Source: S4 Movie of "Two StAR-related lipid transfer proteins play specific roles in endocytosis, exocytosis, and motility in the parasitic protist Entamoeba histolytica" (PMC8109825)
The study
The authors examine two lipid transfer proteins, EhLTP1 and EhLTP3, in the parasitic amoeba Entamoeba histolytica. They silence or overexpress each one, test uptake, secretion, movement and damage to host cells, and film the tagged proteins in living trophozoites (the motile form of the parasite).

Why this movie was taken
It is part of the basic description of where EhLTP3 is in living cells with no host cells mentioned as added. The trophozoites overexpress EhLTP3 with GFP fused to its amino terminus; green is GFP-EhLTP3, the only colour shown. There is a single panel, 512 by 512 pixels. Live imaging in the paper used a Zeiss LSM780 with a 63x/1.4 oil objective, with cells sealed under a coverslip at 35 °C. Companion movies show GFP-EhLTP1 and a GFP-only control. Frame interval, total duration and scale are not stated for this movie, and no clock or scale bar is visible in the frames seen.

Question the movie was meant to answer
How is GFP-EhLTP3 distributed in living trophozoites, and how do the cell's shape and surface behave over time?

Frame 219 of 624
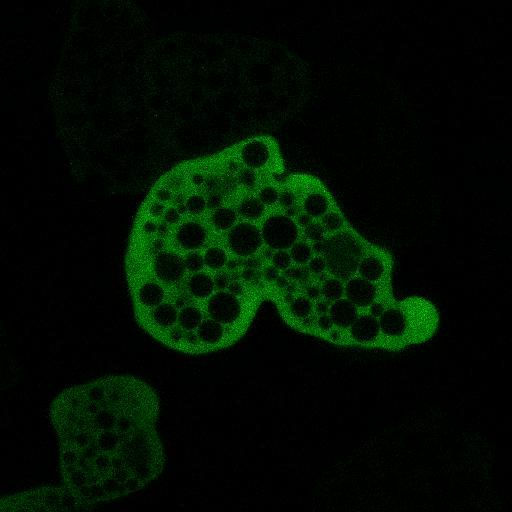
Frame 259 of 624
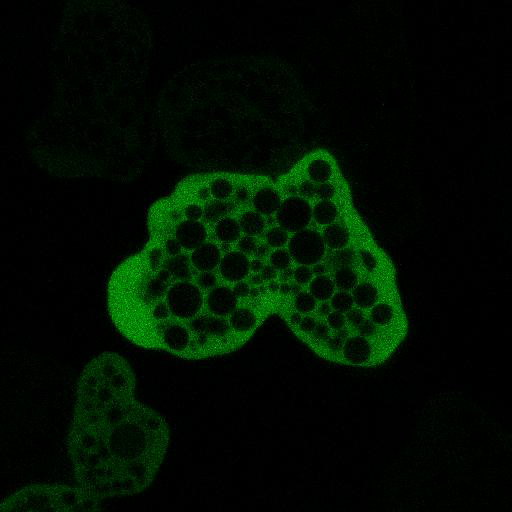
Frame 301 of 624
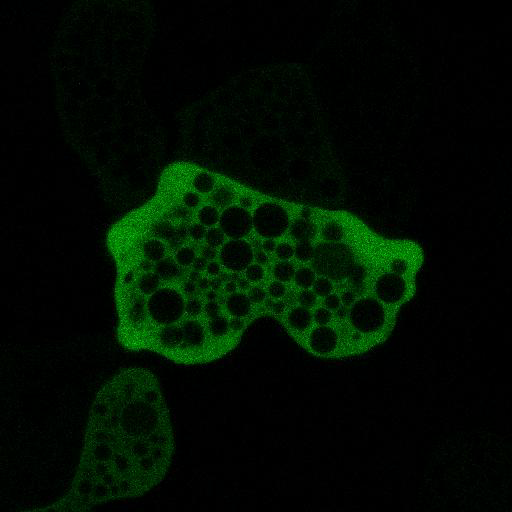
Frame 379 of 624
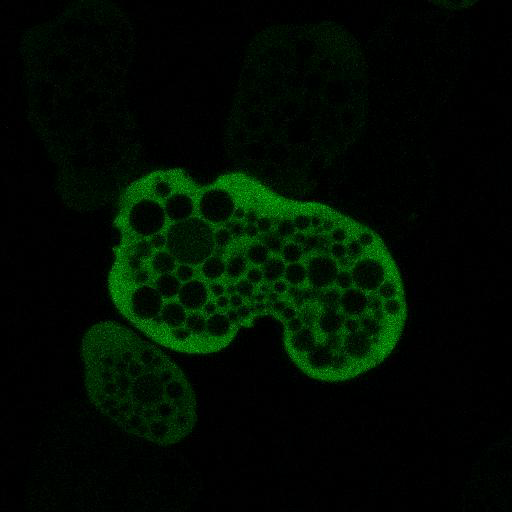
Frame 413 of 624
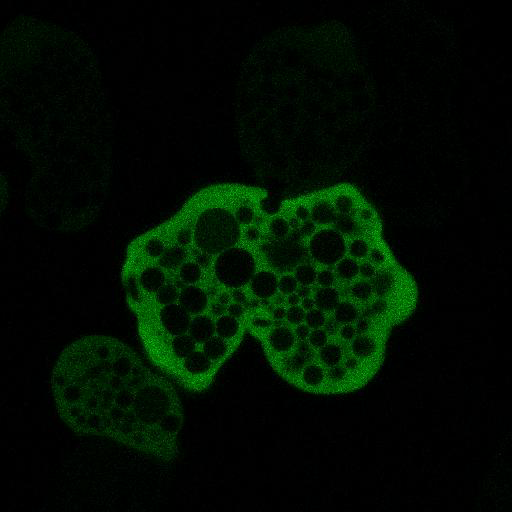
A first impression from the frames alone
Folds trapped between blebs may become macropinosomes, so blebbing itself could drive fluid uptake. Frames show flattened, lens-shaped dark bodies lying parallel to the membrane just inside sites of recent blebbing or retraction. Many vanish or open, but the notes follow one that rounds up near the left margin and another on the right flank that darkens, widens and moves inward. Macropinocytosis usually uses actin-driven cups. Inference: here the merging of neighbouring blebs or cortical contraction may enclose fluid instead. GFP-EhLTP3 shows no separate rim on these bodies, whereas the companion dextran movie reports it at the pinocytic cup, so two uptake routes are possible.

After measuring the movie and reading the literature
Surface folds under a blebbing amoeba's membrane
Thin dark slits appear just under the surface of a blebbing Entamoeba cell; of eight examined, two appear to open to the outside again and none could be followed to a swallowed, stable vacuole.

What the movie cannot test comes first. It is one plane with no dextran, membrane dye or myosin block, so whether any slit is sealed, swallowed or caused by blebbing is open. Of eight hand-picked slits in one cell, none was followed unbroken to a stable round vacuole; two appear to open to the outside, one shrinks, one fragments, two are lost and two were not followed to an end.

The slits themselves are real. On the right flank one develops at frames 439-445 in clear cytoplasm, 8-10 px under the margin and parallel to it, growing from 10 to 31 px long. It darkens and drifts inward about 10 px while the margin retracts about 6 px, then loses identity under a large new bleb at 457. On the left another grows from 13 to 109 px and becomes plumper, not shown round. The left body at 195-217 instead starts round and later elongates, as a squeezed vacuole would. Elongated bodies are as common deeper in the cell; only their alignment is peripheral.

The likeliest reading is that several are inward surface folds filled with medium. The support comes from another movie: in S8 one crescent inside an unlabelled neighbour contains dextran, enlarges, and then is open to the medium. It also warns that a slit that looks closed in one plane need not be sealed. In S7 one cup does close in plane around dextran, but nearby small dark bodies hold little of it, so darkness in S4 does not prove new fluid.

Cause is weaker. Margins at the eight sites lay below the median displacement in 8 of 8 cases over 16 frames, 7 of 8 over 8 and 6 of 8 over 32 (P 0.02, 0.10, 0.03, uncorrected). Two automatic tracks left out of this set lay at advancing margins. Retraction is therefore a lean, not a finding. Sealing by neighbouring blebs is seen in plane at one site, whose pocket shrinks.

Two uptake routes are not supported: slit rims reach 1.03-1.06, slightly above the interior 95th percentile of 1.02, while the S7 cup at frames 10-23 is only 0.95-1.10 times the cell's median.

The paper already reports peripheral invaginations here and counts such events in S8 Fig, without a bleb link. The nearest opened work, PMC13213987, describes mostly transient bleb-base invaginations, occasionally internalised, in mammalian cells. What remains is a similar-looking, largely unproven case in one Entamoeba cell.

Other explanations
1. Macropinocytic cups seen edge-on (the paper's reading): about 25%. For: the one S7 cup is open at 9-21 and closed in plane at 22-24, dextran 36-42 against medium 51-53 while area falls from 230 to 56 px. Against: some S4 slits show no in-plane mouth.

2. Existing vacuoles squeezed or sectioned at the cortex: about 30%, and most likely for 1 of 8 sites (199), which starts round. For: elongation is no commoner at the edge; in S7 small peripheral dark bodies hold little dextran (10-19 against about 52), so darkness does not prove new fluid. Against: 439 develops in clear cytoplasm.

3. Transient sub-bleb invaginations: about 15%. For: inward membrane that mostly disappears. Against: reported with bleb expansion, whereas these sites lean, weakly, to retraction.

4. Clefts sealed by neighbouring blebs (first reader's favoured idea): 1 of 8 sites in plane (443), and it shrinks; about 10% as the general mechanism.

5. Two uptake routes because of different EhLTP3 rims: about 5%. S4 slit rim ratios 0.96, 1.01, 1.06, 1.03 at 441-447; the last two slightly exceed the interior-vacuole 95th percentile of 1.02, which goes against 'no rim'; the measure failed from 449. S7 cup: 1.12-1.34 relative to nearby vacuole-rich cytoplasm at 10-22, but 0.95-1.10 relative to the cell's median. Not decisive either way. The authors concede the described S7 features were not well observed.

(Rivals overlap; probabilities need not sum to one.)

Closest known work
Nearest: PMC13213987 (opened in passages): sub-bleb invaginations form de novo at the bleb base, stay connected to the plasma membrane, are mostly transient, and in some cases fragment and are internalised. Same: bleb-associated, mostly reversible infoldings. Differs: mammalian cells, expansion phase, membrane markers and 3D CLEM.

PMC8109825 (source, opened in passages): same movie, invaginations read as pinocytic cups; no bleb link.

PMC3009604 (opened in passages): bleb-associated, myosin IIA-dependent macropinocytosis of a herpesvirus, with dextran and a myosin inhibitor. Same: blebs and fluid uptake. Differs: virus-triggered, endothelial cells.

PMC11560011 and PMC9173640 (opened in passages): Entamoeba macropinocytosis through cups and crown-shaped invaginations; no bleb-fold account in the passages read.

PMC6117912 (opened in passages): Entamoeba blebs and other protrusions; no uptake link in the passages returned.

Left as new: only that similar reversible slits are seen in one Entamoeba cell, with a weak lean to retraction sites.

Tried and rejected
First detector run timed out, replaced by a check. Elongation alone as a sign of a fold: rejected. Bleb advance as the usual trigger: not supported at 8 hand-picked sites, but two omitted automatic tracks (229, 557) were at advancing margins, so retraction is not established either. EhLTP3-specific excess of slits: not claimed. Rim-based two routes: indecisive; S4 measure invalid from 449, with ratios near 0.87 from a whole-cell mis-segmentation. Tracking of the right slit failed after 445 and of the corner pocket throughout. The 557 track was not inspected by eye.

